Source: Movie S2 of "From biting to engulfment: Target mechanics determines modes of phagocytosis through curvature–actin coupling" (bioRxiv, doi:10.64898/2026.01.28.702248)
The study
The authors combine computer simulations of two deformable vesicles with experiments on phagocytes meeting targets of different stiffness or membrane tension, and ask how target mechanics affects the interaction.

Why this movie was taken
It is the high-tension case of the giant unilamellar vesicle (GUV) experiments. GUVs of POPC and biotin-DOPE, filled with 300 mOsm sucrose (hyperosmotic to PBS, so the membrane is taut), were coated with fluorescent anti-biotin antibody and added to macrophages plated on glass at 37°C. Green: macrophage, with LifeAct-GFP reporting actin and, according to the movie legend, CellTracker Green in the cytosol (same colour). Magenta: Alexa Fluor 647 anti-biotin antibody on the GUVs. Live spinning-disk confocal, 60x objective, single panel, 23 frames, 30 s per frame. No clock or scale bar is visible in the frames seen. The macrophage line is not stated. The frames carry no labels; the movie was identified from its caption number and file order.

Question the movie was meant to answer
How does a macrophage interact with high-tension antibody-coated GUVs over time, and where is its actin during contact?

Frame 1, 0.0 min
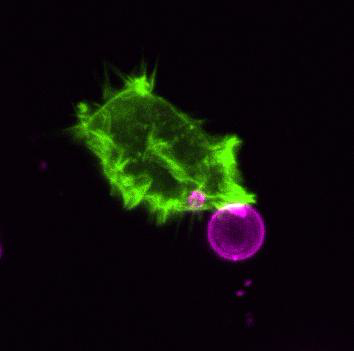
The macrophage spreads on the glass and uses Fc receptors to read antibody on a target. In other phagocytes, IgG-bound Fc receptors cluster, signal through Syk and PI3K, and drive Arp2/3-branched actin into a cup that advances around the particle. Here the target is a fluid lipid vesicle: its biotin-lipids, and the antibodies on them, can diffuse and gather where receptors hold them, while the hyperosmotic filling stretches the membrane and should make it resist deformation. The experiment asks whether the cell engulfs so taut a target, or does something else to it, and where actin works.

Contact has already begun. The large GUV is still nearly circular, as expected under tension, and sits outside the cell against an actin-rich corner. Antibody is concentrated at that interface compared with the rest of the rim, which suggests that receptors have trapped mobile ligand there, though a tilted membrane face could add to the brightness. LifeAct is strong just behind the contact, but no arms yet embrace the vesicle. Ruffles and thin spikes elsewhere show that the cortex is active overall. A small antibody-bearing body lies within the cell outline, probably an earlier-captured vesicle or fragment; a flat image cannot show whether it is internalized or lies above or below the cell.

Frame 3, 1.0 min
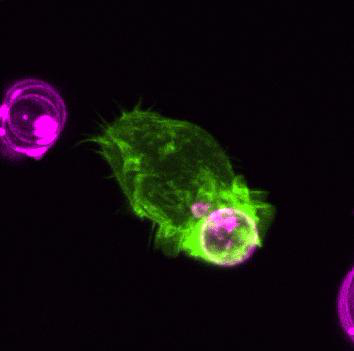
The macrophage is now engulfing the GUV: an actin-rich cup has spread from the contact around most of the vesicle within a minute. Actin first crossed the vesicle's face as a sheet with a distinct front, leaving the far third bare. It now follows almost the whole rim, with only a short distal arc showing antibody without matching LifeAct, so the cup looks nearly complete, though closure is not shown. Fc receptors probably engage fresh antibody at the front and trigger Arp2/3-driven extension.

The vesicle stays nearly circular and similar in size. That is what a taut membrane guiding the cup would do, but a softer vesicle can also stay round under a cell, so shape alone does not report tension. Actin is now patchier over the vesicle's face than along its rim, perhaps because it is starting to disassemble behind the front. Antibody patches persist toward the cell body, supporting ligand clustering. Meanwhile ruffles and the spiky far corner lose LifeAct, suggesting that actin assembly is being concentrated at the target.

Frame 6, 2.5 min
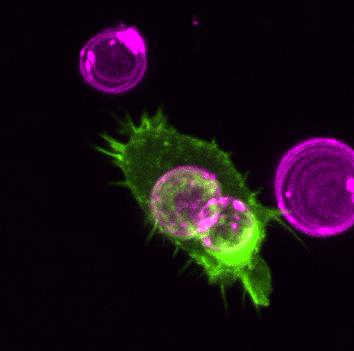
The macrophage is probably finishing its first meal while starting on two more. Around the first GUV, LifeAct has faded from the cell-facing side and gathered into a dense crescent on the outer side, with cytoplasm and a ruffle now beyond it. That fits a cup whose actin disassembles at the base while the closing end pushes inward, as seen when macrophages take up large IgG-coated beads [PMC4634337], though sealing is not shown.

The small antibody-bearing vesicle beside it gains a bright LifeAct crescent at 1.5 min and a complete-looking LifeAct ring at 2.0 min, so the cell probably builds a separate cup around it; by 2.5 min it is lost in the overlap between the larger vesicles.

A larger GUV appeared over the cell body already round and almost free of LifeAct, so it more likely settled from above than entered through a cup. About a minute later, patchy actin covers its face and its rim, suggesting that its antibody triggered its own local response. The vesicles stay circular, with no visible pinching.

Thin protrusions have also reached a third GUV. The engaged vesicles' outlines cross and free GUVs show nested outlines, so each image probably combines several focal planes taken while objects move; depth and internalization remain unresolved.

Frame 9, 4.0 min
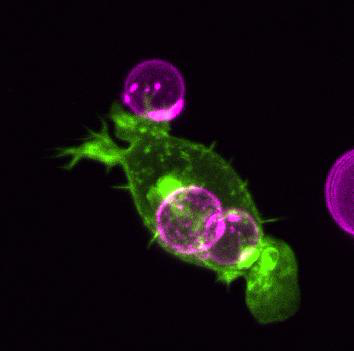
The macrophage completes an actin shell around the second GUV and then dismantles it, so it probably now holds both engaged GUVs as phagosomes. At 3.0 min LifeAct follows the second GUV's entire rim; 30 s later the rim has fallen to little above the cytosol. Actin therefore covered and largely left this vesicle within about 1.5 min, which fits a brief phagocytic coat. The first GUV loses its dense outer crescent over the same period. Compact LifeAct patches then form where the vesicles overlap, over antibody, and later beside each one. They could be residual uptake of the small vesicle last seen there, actin "flashing" on phagosomes, or nearby cortical activity. Both vesicles stay round, though sealing is still unproven.

Beyond the first GUV, the cell pushes out a smooth, cytosol-filled lobe within 30 s, bleb-like or a broad lamella; the actin ring at its base may be a macropinosome.

The third GUV drifts away, so that contact did not hold. At the opposite end, a fourth GUV is touched by a faint protrusion from 3.0 min but does not yet provoke a cup. It rotates: its bright antibody patch lies away from the cell at 3.5 min and faces it at 4.0 min, when a thin actin strand climbs the near face. Free GUVs carry such patches too, so my earlier ligand-trapping inference is weaker.

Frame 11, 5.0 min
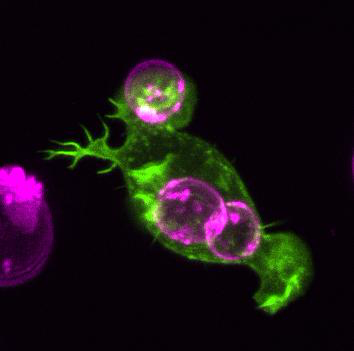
The macrophage is now committing to the fourth GUV, its actin work shifting away from the two vesicles it already holds. The contact had lasted more than a minute with little actin. Once the vesicle's antibody-dense patch faced the cell at 4.0 min, LifeAct strengthened over it at 4.5 min while a small neighbouring lobe rose about halfway up beside the vesicle. Thirty seconds later, patchy actin has spread abruptly over the vesicle's face and cytosol flanks it. The far rim is still bare, so this is an early, incomplete cup. Densely packed antibody may have helped to start it, since tighter Fc-receptor clustering promotes the initiation of engulfment elsewhere [PMC8175083]; one vesicle cannot establish that. The patch stays on the cell side, as receptor tethering would allow.

The second GUV briefly carries curved actin strands and a bright spot where it overlaps the first, then both lose most LifeAct yet remain round. This fits coat disassembly after uptake. The dense patch beside the second GUV gives way to sheet-like actin near the cell's flank, favouring cortical ruffling over phagosome flashing there.

At the opposite end, the smooth lobe collapses into an actin-rich stub, then re-expands, as a bleb or ruffling lamella might. Its basal ring vanishes, leaving my macropinosome suggestion unsupported.

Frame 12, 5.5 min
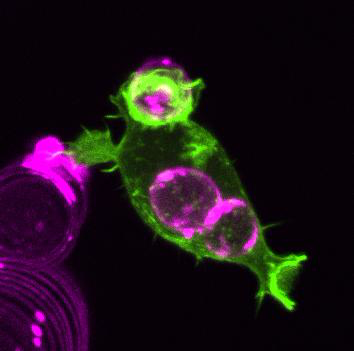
The macrophage has built a strong phagocytic cup on the fourth GUV within 30 s. LifeAct rises from patches to a dense collar around the cell-facing side and flanks, plus a broad ring over the vesicle's face. The distal cap still carries antibody without matching actin, so the cup is open. Fc-receptor signaling probably drives this branched assembly. The exposed cap keeps its round contour, so the collar shows no clear pinching. The large antibody patch has shifted from the cell-side rim onto the cell-side half of the face, where it fills the actin-poor centre of the ring. Actin may already have cleared from this first-engaged region while the front moves on, or the vesicle may simply have rolled; tethering remains possible but unproven.

Meanwhile, the spiky protrusion fills into a lamella as a large antibody-rich vesicle comes nearer, and a thin actin strand overlaps its aggregate: probably first contact, without a cup.

The two held vesicles remain low in LifeAct and now abut along an antibody-rich boundary, though focus may contribute. The opposite lobe retracts again into an actin-lined stub, supporting repeated protrusion and contraction.

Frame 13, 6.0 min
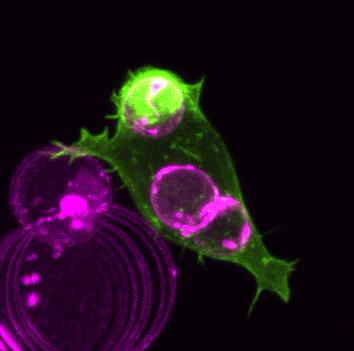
The macrophage has carried its cup over the fourth GUV in 30 s and is probably at or near closure. LifeAct has left the cell-facing base, exposing antibody there, and is now dense over the previously bare distal cap and much of the face. This repeats the first GUV's sequence: branched actin probably assembles at the advancing front while disassembling behind it. The vesicle also sits deeper in the cell, as if the closing actin pushes it inward or the cell body advances around it. It stays round, so the taut membrane shows no pinching; sealing itself is not resolved.

The side lamella has become a broad-based arm whose actin-rich fingers lie along the large antibody-rich vesicle's rim, without a cup. That vesicle's aggregate now lies away from the contact, so it probably rotated or shifted, and the aggregate is not what holds the fingers.

The held vesicles remain round and low in LifeAct. LifeAct also falls along the flank and in the opposite stub, which refills with cytosol, consistent with actin assembly favouring the new cup.

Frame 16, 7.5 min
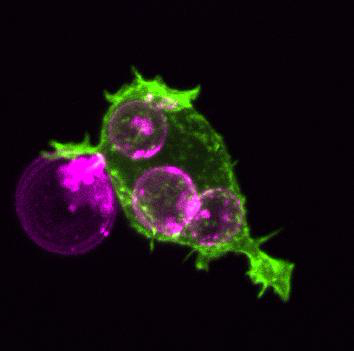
The macrophage has probably completed uptake of the fourth GUV and is drawing it inward. LifeAct clears from the vesicle's face and gathers outside it as curved ruffles, then a spiky cap, while the vesicle moves about half its diameter deeper without obvious change in size or roundness. Actin disassembly around the new phagosome, with assembly persisting at the closure site, would explain this. Small antibody-bearing spots remain in the actin cap as the main patch moves over the vesicle's face; they may be membrane or antibody left behind at closing, though a separate fragment is possible.

The large antibody-rich vesicle is now better held: its multiple outlines, probably from movement between focal planes, reduce to nearly one. Its aggregate moves to the arm's base as LifeAct strengthens there, so the aggregate may now contribute to adhesion, unlike at 6.0 min. Most of its rim is still uncovered.

The first two GUVs stay round and regain only scattered LifeAct spots, while actin rises along the flank and opposite stub, suggesting renewed cortical assembly.

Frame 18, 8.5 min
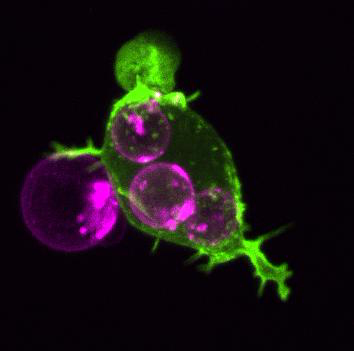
The macrophage is probably shifting from closing the cup to rapid membrane protrusion at the same edge. The spiky actin cap over the fourth GUV first loosens, then a smooth, rounded lobe appears beyond it within 30 s. Its speed and diffuse signal suggest a bleb or ruffle, as at the opposite end earlier, but it is brighter than the cell-body cytosol, contains a denser actin streak and is partly blurred, so a thick lamella or material from another plane remains possible.

The fourth GUV moves little further inward and stays round with sparse LifeAct spots. Antibody-bearing spots remain in the residual cap, now beside antibody reaching toward the vesicle rim. They may mark membrane left at closure or a persistent connection, so sealing is still unproven.

The large antibody-rich GUV remains attached, but the arm thins without forming a cup. Its aggregate shifts from the arm's base to the cell's flank, weakening my 7.5 min adhesion idea. The opposite stub narrows into thin branches, suggesting local retraction.

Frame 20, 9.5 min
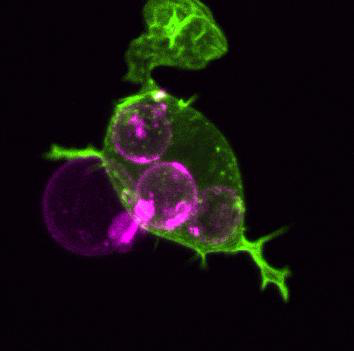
The macrophage is probably drawing in antibody-rich membrane from the large GUV without building a cup around it. The aggregate first meets the flank, overlapping LifeAct. Thirty seconds later, one dense antibody body lies within the cell outline beside a held vesicle and another remains outside, with bright material crossing the cell edge between them. The large GUV has also moved toward the cell, staying nearly round. Fc-receptor adhesion and cortical pulling could cause this, and it may begin partial uptake or nibbling. However, the vesicle could have slid over or under the cell, or the held vesicle's own patch rotated into view. No severing is visible.

The lobe beyond the fourth GUV advances, then flattens into a broad, actin-ribbed lamella on a narrow neck, making my bleb suggestion less likely. The actin cap thins to a cortical band as post-closure actin probably disassembles. One antibody–LifeAct spot persists at the neck, so sealing remains unresolved.

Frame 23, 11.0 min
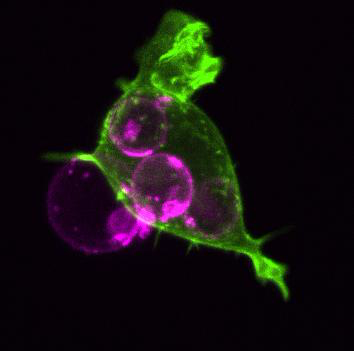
The macrophage is converting its outer lamella into a contracting, heavily ruffled protrusion. LifeAct gathers into dense folds at the distal edge, then the ruffled side swings back to the cell body as the narrow neck broadens. Branched-actin ruffling with cortical contraction would explain this; curved folds could precede macropinocytosis, but no sealed compartment is visible. A second ruffle beside the fourth GUV rises and nearly vanishes within a minute, so this assembly is brief and local.

The antibody spot at the neck loses most LifeAct, briefly regains some, then lies inside the cell edge near the fourth GUV. The cell has therefore probably drawn in or covered leftover membrane, favouring closure without proving it.

The large GUV stays round, overlaps the cell's flank and still has no cup, while its arm thins. Part of its aggregate now resolves as a smaller vesicle. The dense antibody body remains within the cell outline without steady inward progress, small antibody spots with LifeAct lie just inside the edge near it, and the GUV's remaining rim and face are dimmer than a few minutes ago, although the second GUV has not faded. Partial uptake of its membrane therefore stays possible, as do overlap in depth and spreading of antibody into the contact. A round outline does not settle it, because a vesicle can stay round while small pieces are removed.

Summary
This macrophage most likely engulfs taut, antibody-coated vesicles whole by building an actin cup, probably through Fc receptors, that moves over the target and clears behind its advancing front. LifeAct was concentrated behind the first contact at 0.0 min, surrounded almost all of that GUV by 1.0 min and gathered in an outer crescent by 2.5 min. A small neighbouring vesicle gained its own LifeAct ring at 2.0 min. A second GUV, which probably settled from above, gained patchy actin by 2.5 min, a complete rim of actin at 3.0 min, and lost most of it by 3.5 min. Both large vesicles stayed round inside the cell outline. The fourth GUV gave the clearest sequence: first touch at 3.0 min, antibody patch against the cell at 4.0, abrupt actin spread at 5.0, a collar at 5.5, a distal actin cap at 6.0 and inward movement, mostly by 6.5. Large lobes extended beyond the first and fourth GUVs at 4.0 and 8.5 min; the later one became a ruffled lamella by 11.0 min. A large GUV was held from about 6.0 min but had no cup at the end, while a third drifted away. Sealing and depth were never resolved.

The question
The movie answers the question partly. In this cell, three GUVs prepared to be taut were probably engulfed whole, each with a passing actin coat. Actin began at the contact, formed a collar at the cell-facing side and flanks (5.5), moved to the distal cap (6.0) and largely cleared as the vesicle moved inward (6.5–8.5), as in uptake of large IgG-coated beads [PMC4634337]. The large GUV shows that contact need not lead to engulfment within minutes, and loss of a small piece of it cannot be excluded. Roundness is weak evidence for wholeness: in the companion low-tension movie a GUV kept its outline and size while antibody bodies collected inside the macrophage. Separate work links high GUV tension to phagocytosis and low tension to trogocytosis [PMC12716991]. Here tension was not measured, internalization needs depth information, and cytosolic dye shares the LifeAct channel, so this movie alone cannot show that tension caused whole engulfment.

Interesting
1. Large lobes appeared beside two vesicles soon after their outer actin caps dispersed or loosened (4.0, 8.5 min). Uptake may trigger local membrane delivery, pressure-driven protrusion or ruffling. The link is tentative, from two events in one cell. Time lobes against sealing in many cells, with membrane and exocytosis markers and with myosin or Arp2/3 inhibitors.

2. The large GUV stayed attached without a cup from about 6.0 to 11.0 min, while antibody-rich material came to lie within the cell outline (9.5–11.0 min) and the rest of the vesicle dimmed. Its size, sparse rim antibody or a cell surface depleted by earlier meals could limit uptake; a lower tension than its neighbours could favour nibbling, since electroformed GUVs vary widely in tension [PMC12716991]. The absence of a cup is fairly certain; the reason and any membrane transfer are not. Use aspirated GUVs of known tension and size with matched antibody, and z-stacks with a lipid dye.

3. After about 7 min the first GUV's rim antibody fell by roughly half and the fourth's by about a third, while the neighbouring second GUV held steady, so uniform bleaching is not the cause. Phagosome maturation could remove or degrade antibody, but focus could equally explain this, so confidence is low. Use z-stacks, a pH-sensitive antibody dye and a lysosome marker.

